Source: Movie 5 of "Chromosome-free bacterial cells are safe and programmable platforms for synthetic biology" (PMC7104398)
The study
The authors make "SimCells", bacteria whose chromosome is cut by the I-CeuI endonuclease and then degraded, and test whether plasmid-borne genetic circuits work in them and for how long.

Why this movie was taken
It characterises a reporter before its use in SimCells. The cells are wild-type E. coli without I-CeuI, so their chromosome is not cut. They carry mCherry-ASV, which is mCherry fused to the ASV variant of the ssrA tag, a tag recognised by the ATP-dependent proteases ClpXP and ClpAP. In the study this reporter is on a plasmid under an erythromycin-inducible promoter. Red is mCherry-ASV fluorescence; the dim grey cell outlines are probably transmitted light (not stated). Single panel. Cells lie on an agar slide under a fluorescence microscope. The methods give one frame every 15 min for about 24 h for videos in general; the exact timing of this file is not stated, and no clock or scale bar is visible. Black borders at the image edges are probably from image alignment.

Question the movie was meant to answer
How does red fluorescence from the tagged mCherry behave over time in individual cells?

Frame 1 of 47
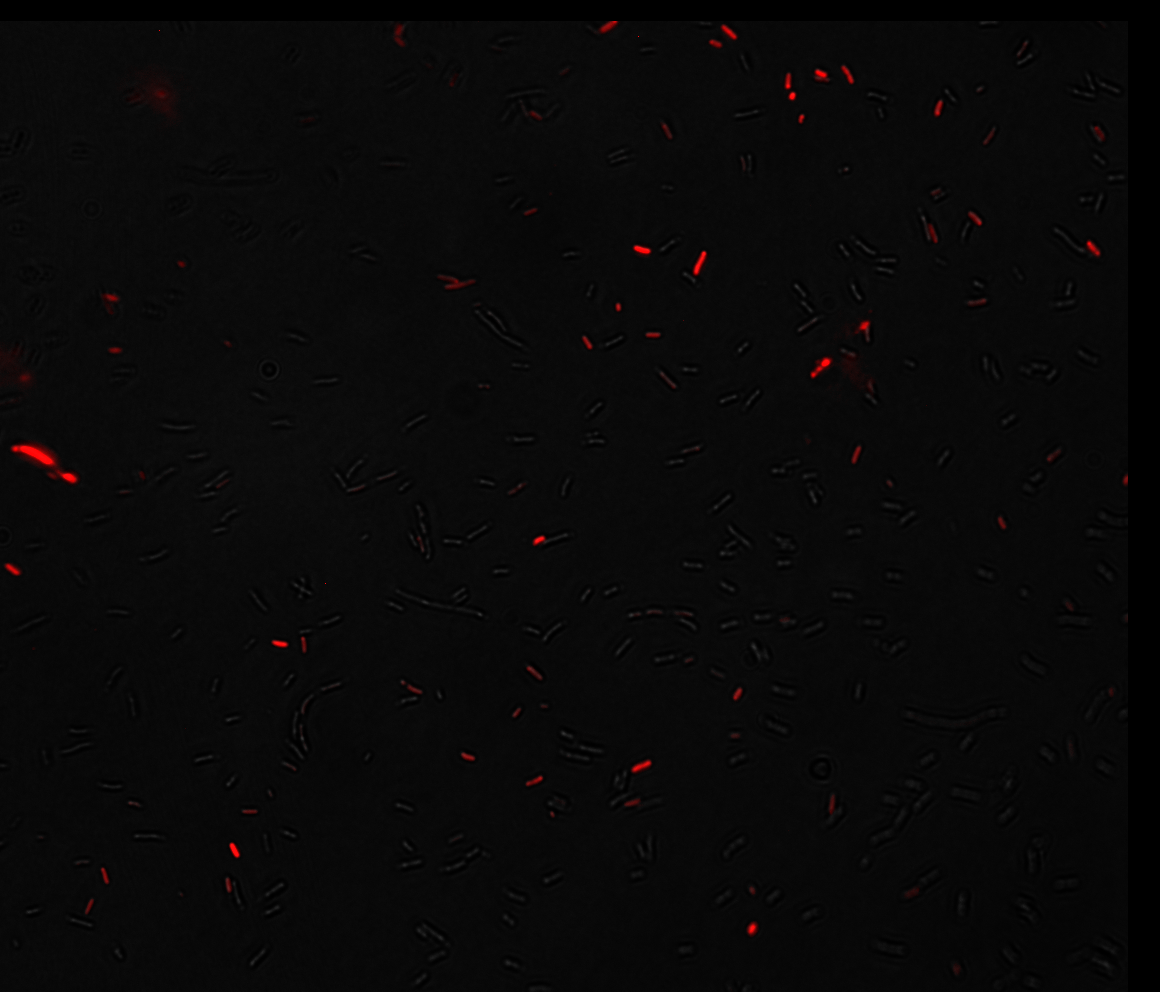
These wild-type E. coli keep their chromosome, so they should be able to grow, divide and renew their proteins. Each cell's mCherry-ASV level is a balance: transcription from the erythromycin-inducible plasmid promoter, translation and chromophore maturation add fluorescence, while ClpXP and, to a lesser extent, ClpAP (PMC8512704) unfold and digest the tagged protein using ATP, and growth dilutes what remains. The movie's caption gives mCherry-ASV a half-life of about 96 min, so without fresh synthesis the signal should fall by half in little more than six frames if frames are 15 min apart. The movie asks how that balance shifts within individual cells.

At the start the population is sparse and strikingly uneven. Most rods show little or no mCherry, a minority are moderately fluorescent, and a few are very bright, often right beside dark neighbours that share the same agar. Differences in plasmid copy number, inducer entry, expression bursts or protease capacity probably contribute; one frame cannot separate them, nor show whether bright cells are healthy. Many cells lie in pairs or short chains, consistent with recent division, and a few long, mostly dark filaments suggest elongation with delayed or incomplete division.

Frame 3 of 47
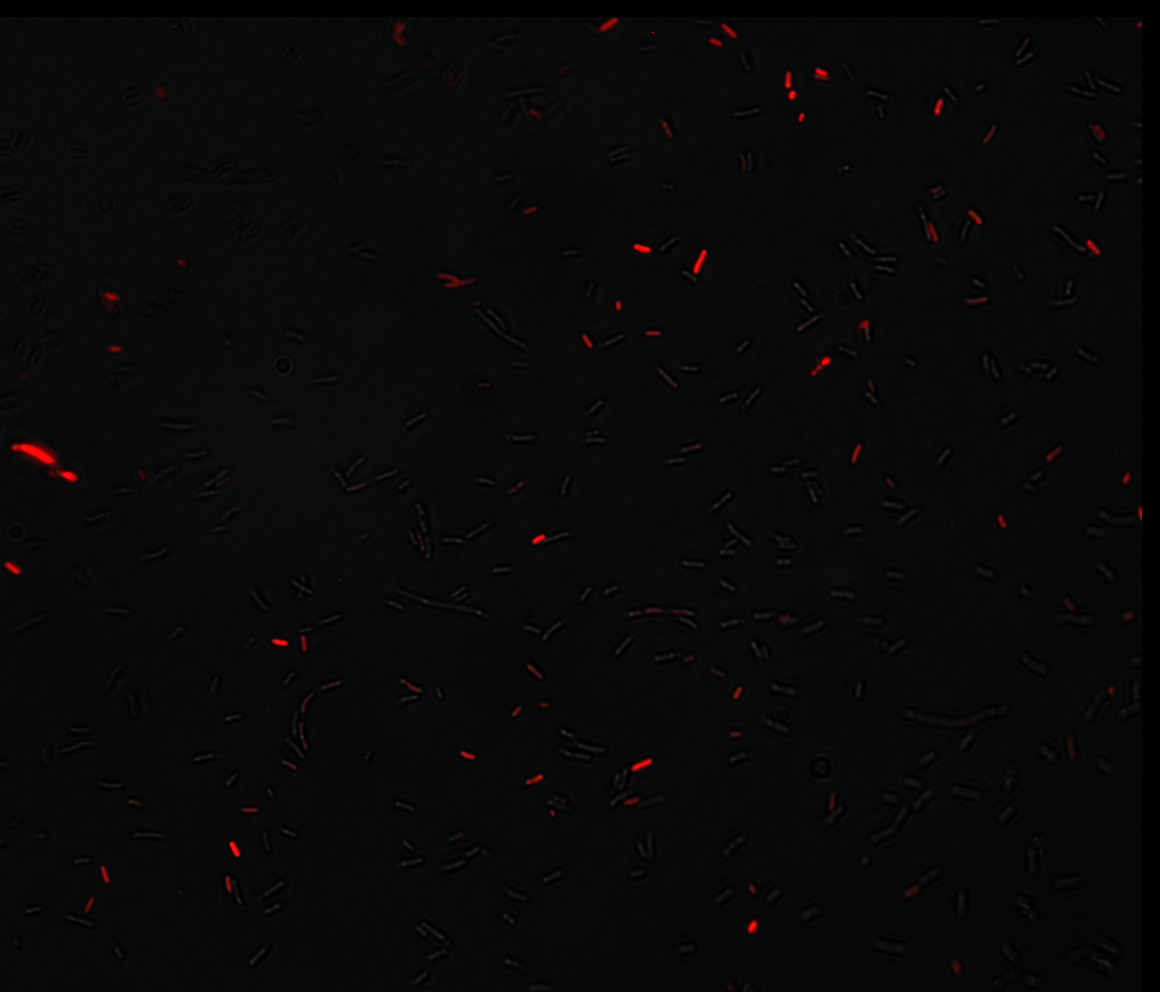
MCherry-ASV is changing on two very different time courses. More cells gain than lose it: about two in five of the measurable cells brighten by over a quarter in two frames and about one in six dims. The curved chain and the long chain in the lower half, almost dark at first, both strengthen, which suggests that expression and maturation there outpace proteolysis and dilution. Some of the gain, especially toward the right, may come from cells settling into focus.

By contrast, one bright rod in the cluster near the upper edge stays bright through frame 2 and has lost its fluorescence by frame 3, leaving only a faint outline. Degradation of a weak ASV tag should dim a cell gradually, so this abrupt loss more probably reflects a ruptured envelope that let the soluble protein escape. The diffuse mCherry halos present at the start also fade, as would happen if protein from earlier lysis were spreading through the agar, although drifting out-of-focus cells could look similar.

Cells show no clear elongation or division, so growth dilution is probably minor so far; with the timing unknown, I cannot say whether growth is arrested.

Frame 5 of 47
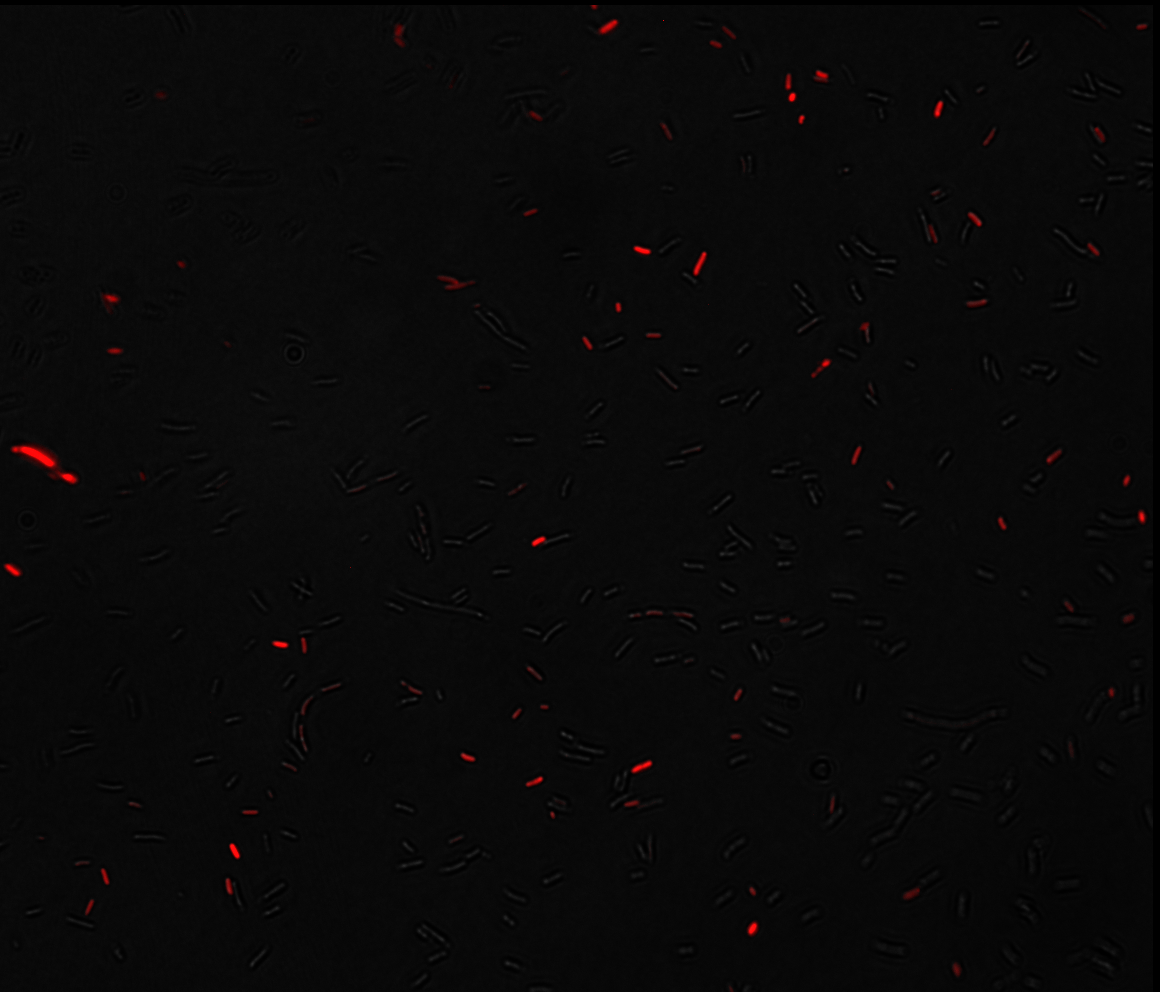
Individual cells are now moving in opposite directions, as expected if each sets its own balance between making and losing mCherry-ASV, with slightly more cells gaining than fading. Several fluorescent rods dim over successive frames: the one at the end of the dark filament near the right edge, one in the side-by-side pair nearby, and one near the upper edge. A few faint cells drop almost to background but keep their outlines. The rods at the filament end and the upper edge lose half or more of their signal within two frames. If frames are 15 min apart, that is about three times faster than the 96 min half-life given for this reporter, so ClpXP/ClpAP digestion alone is unlikely and leakage through a damaged envelope probably contributes.

Over the same interval, a rod toward the right edge brightens, and the curved and long chains keep gaining signal. Photobleaching or a drop in illumination across the field cannot explain these opposing changes, whereas cell-to-cell differences in expression or chromophore maturation probably can.

The fading cells do not visibly lengthen or divide, so growth dilution explains little of their loss. The brightest cells hardly change, perhaps because their large pool or display saturation hides small losses.

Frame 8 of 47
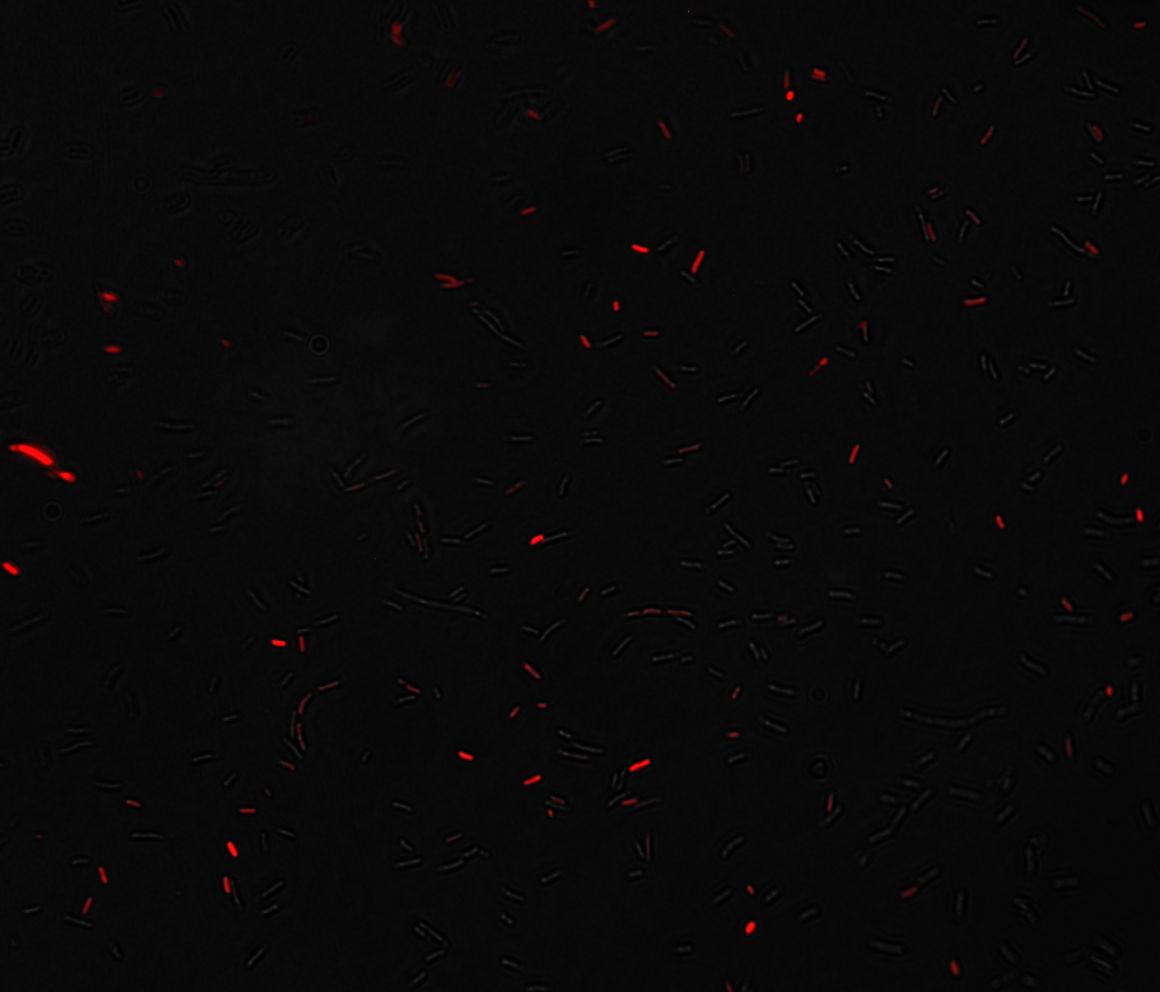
More cells are accumulating mCherry-ASV than losing it: about two in five brighten by over a quarter between frames 5 and 8, against about one in eight that dim. The curved chain is now several times brighter than at the start, the long chain and many isolated rods strengthen, and the rises differ from cell to cell, as continuing synthesis and chromophore maturation would produce; a slow change of focus could add a little.

A few cells empty at their own times while their neighbours hold or gain. Two bright rods nearer the top stay bright through frame 6, then fall to a faint signal by frame 8, one rod toward the right edge still gains through frame 6 and is at background by frame 8, and another fades more steadily. These rods keep their outlines and do not visibly lengthen, so neither complete disintegration nor growth dilution explains the loss. If frames are 15 min apart, losing most of the signal in 30 min far outpaces a 96 min half-life. The hold followed by collapse points to a cell-specific event, most simply leakage through a damaged envelope, rather than ClpXP/ClpAP digestion after synthesis falls.

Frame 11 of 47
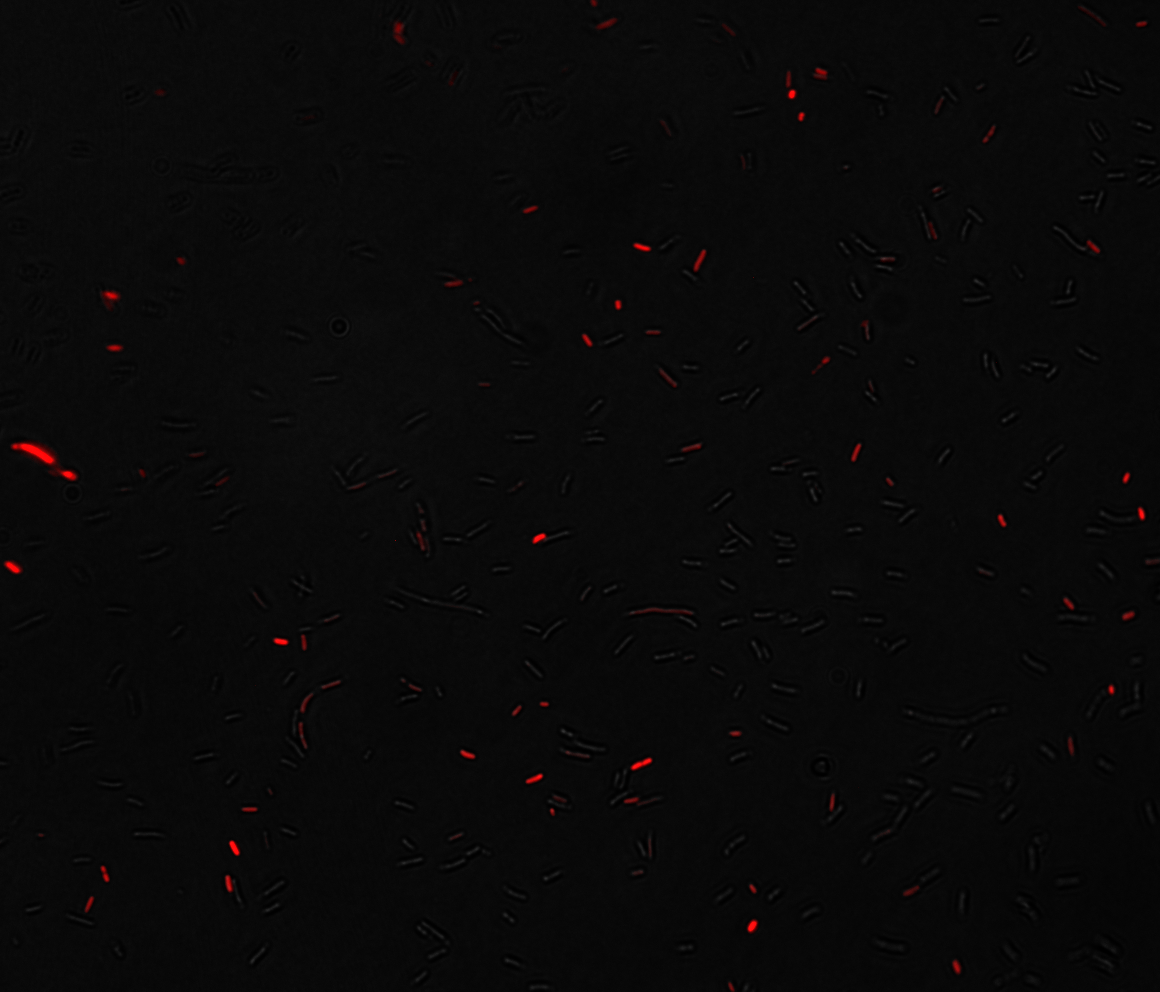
The population keeps diverging, with about as many cells losing mCherry-ASV as gaining it. A moderately bright rod toward the upper right dims in frame 9 and is at background by frame 10, whereas one just below the middle holds through frame 9 and fades over the next two frames. Several fainter rods also go dark within one or two frames. Most of these leave outlines of similar length, so whole-cell breakup and growth dilution remain poor explanations. Their staggered, rapid timing fits each cell's envelope failing independently better than proteolysis with a 96 min half-life.

The curved and long chains meanwhile brighten, and a few isolated rods strengthen or become faintly visible, probably because synthesis and maturation exceed removal there. In the long chain the dark gaps between its three fluorescent segments fill abruptly at frame 11, in transmitted light as well as mCherry, while the chain's total signal hardly changes. Field-wide focus does not shift, so the cytoplasm probably spread into spaces it had been drawn out of, as plasmolysed E. coli pull their inner membrane from the wall mostly at the poles (PMC3325977). The brightest cells barely change, so the reporter is not clearing uniformly.

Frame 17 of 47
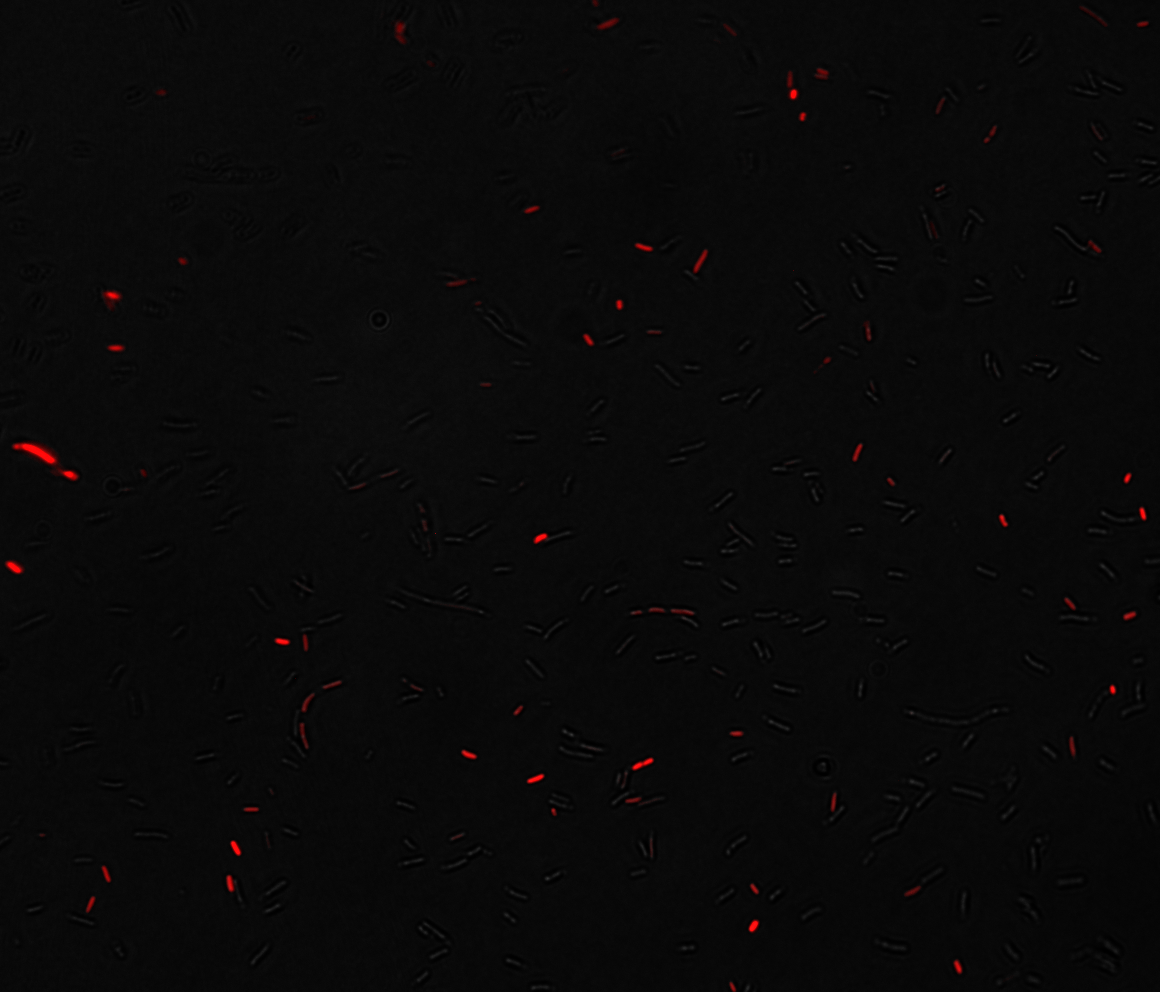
Fluorescence loss now dominates over gain, and it still strikes cells one at a time. A small rod in the lower middle loses all its mCherry-ASV within a single frame (12 to 13), the rod just right of centre loses most of it from 11 to 12 and the rest by 13, and a rod above that fades over two or three frames. Several weaker cells also drop to background. Their outlines remain, but many turn paler as the signal goes, while cells that stay fluorescent keep their contrast. Loss of dense cytoplasm through a failed envelope explains both changes; ClpXP/ClpAP digestion of one protein would not thin the whole cell.

The long chain, joined into one fluorescent body at frame 11, is back in three segments at frame 12, with the same gaps as before and more signal in each segment. Complete septa would not open and close like this, so the gaps are probably spaces from which the cytoplasm reversibly withdraws.

Most bright rods persist, so their synthesis may match removal or their turnover may be slow. No clear growth or division has appeared over 17 frames, which makes these cells look largely non-growing. Low energy or translation could limit both synthesis and ATP-dependent proteolysis, but the movie does not test this.

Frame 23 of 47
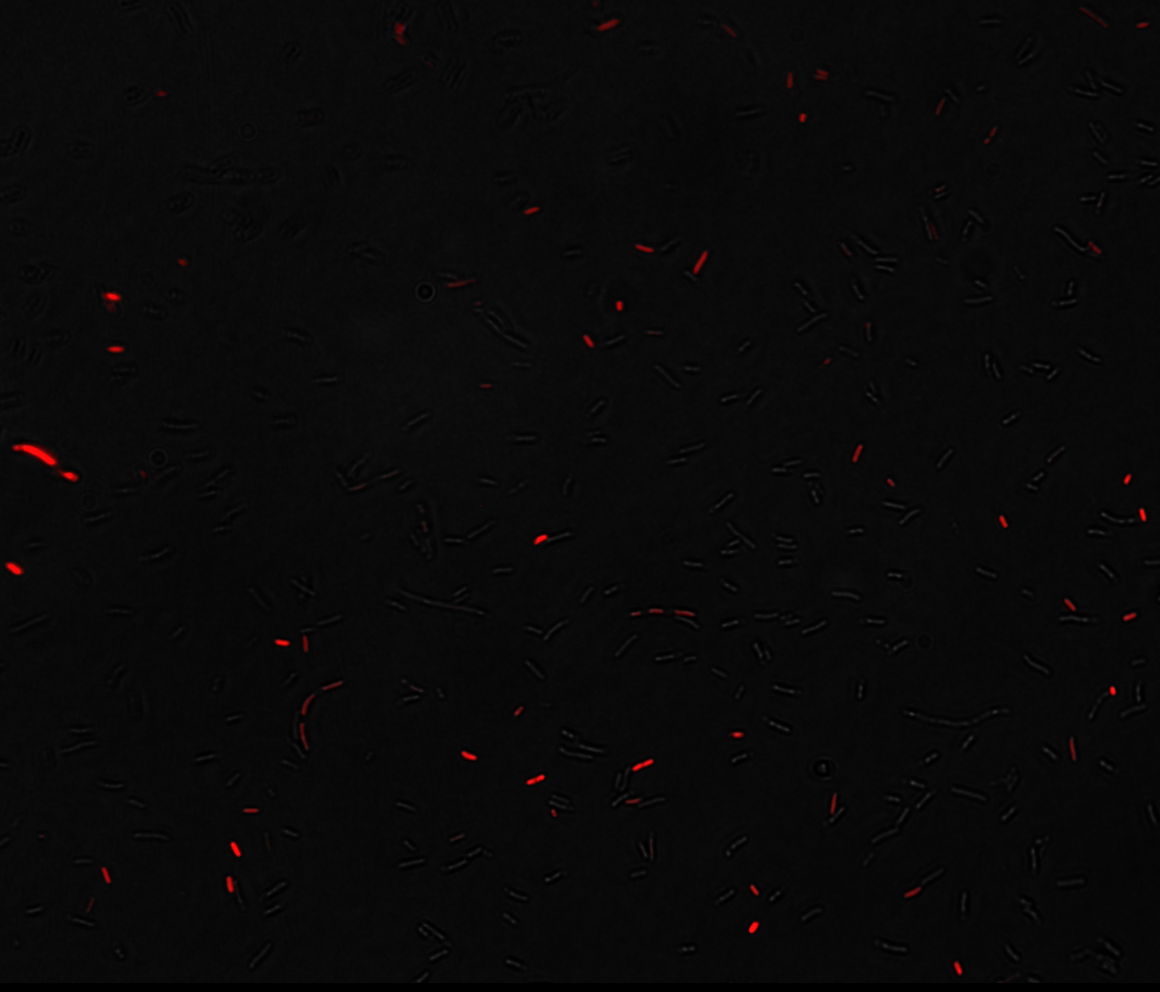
Most fluorescent cells now hold or decline slightly, a near-plateau broken by sudden losses of mCherry-ASV in single cells. A very bright rod in the upper right group and a moderate one at the lower left hold through frame 19, then drop sharply by frame 20. The lower rod keeps a faint trace through frame 23 while its close neighbour stays fluorescent. Steady first-order proteolysis should not produce a hold, a collapse and a lingering remainder, so sudden leakage through a damaged envelope is more likely. A weaker rod to the right of centre fades more gradually, and either route could explain it.

The curved and long chains largely keep their separate fluorescent segments. Few cells still gain: one rod in the lower middle brightens by about a third from frame 17 to 23, probably by continued synthesis or maturation, and no cell clearly lengthens or divides. If frames are 15 min apart, bright cells have persisted for over five hours, more than three 96 min half-lives, so an unreplenished pool turning over at that rate would be below a tenth. Continuing synthesis, proteases saturated by abundant substrate, or low ATP could sustain them, though display saturation may hide some decline.

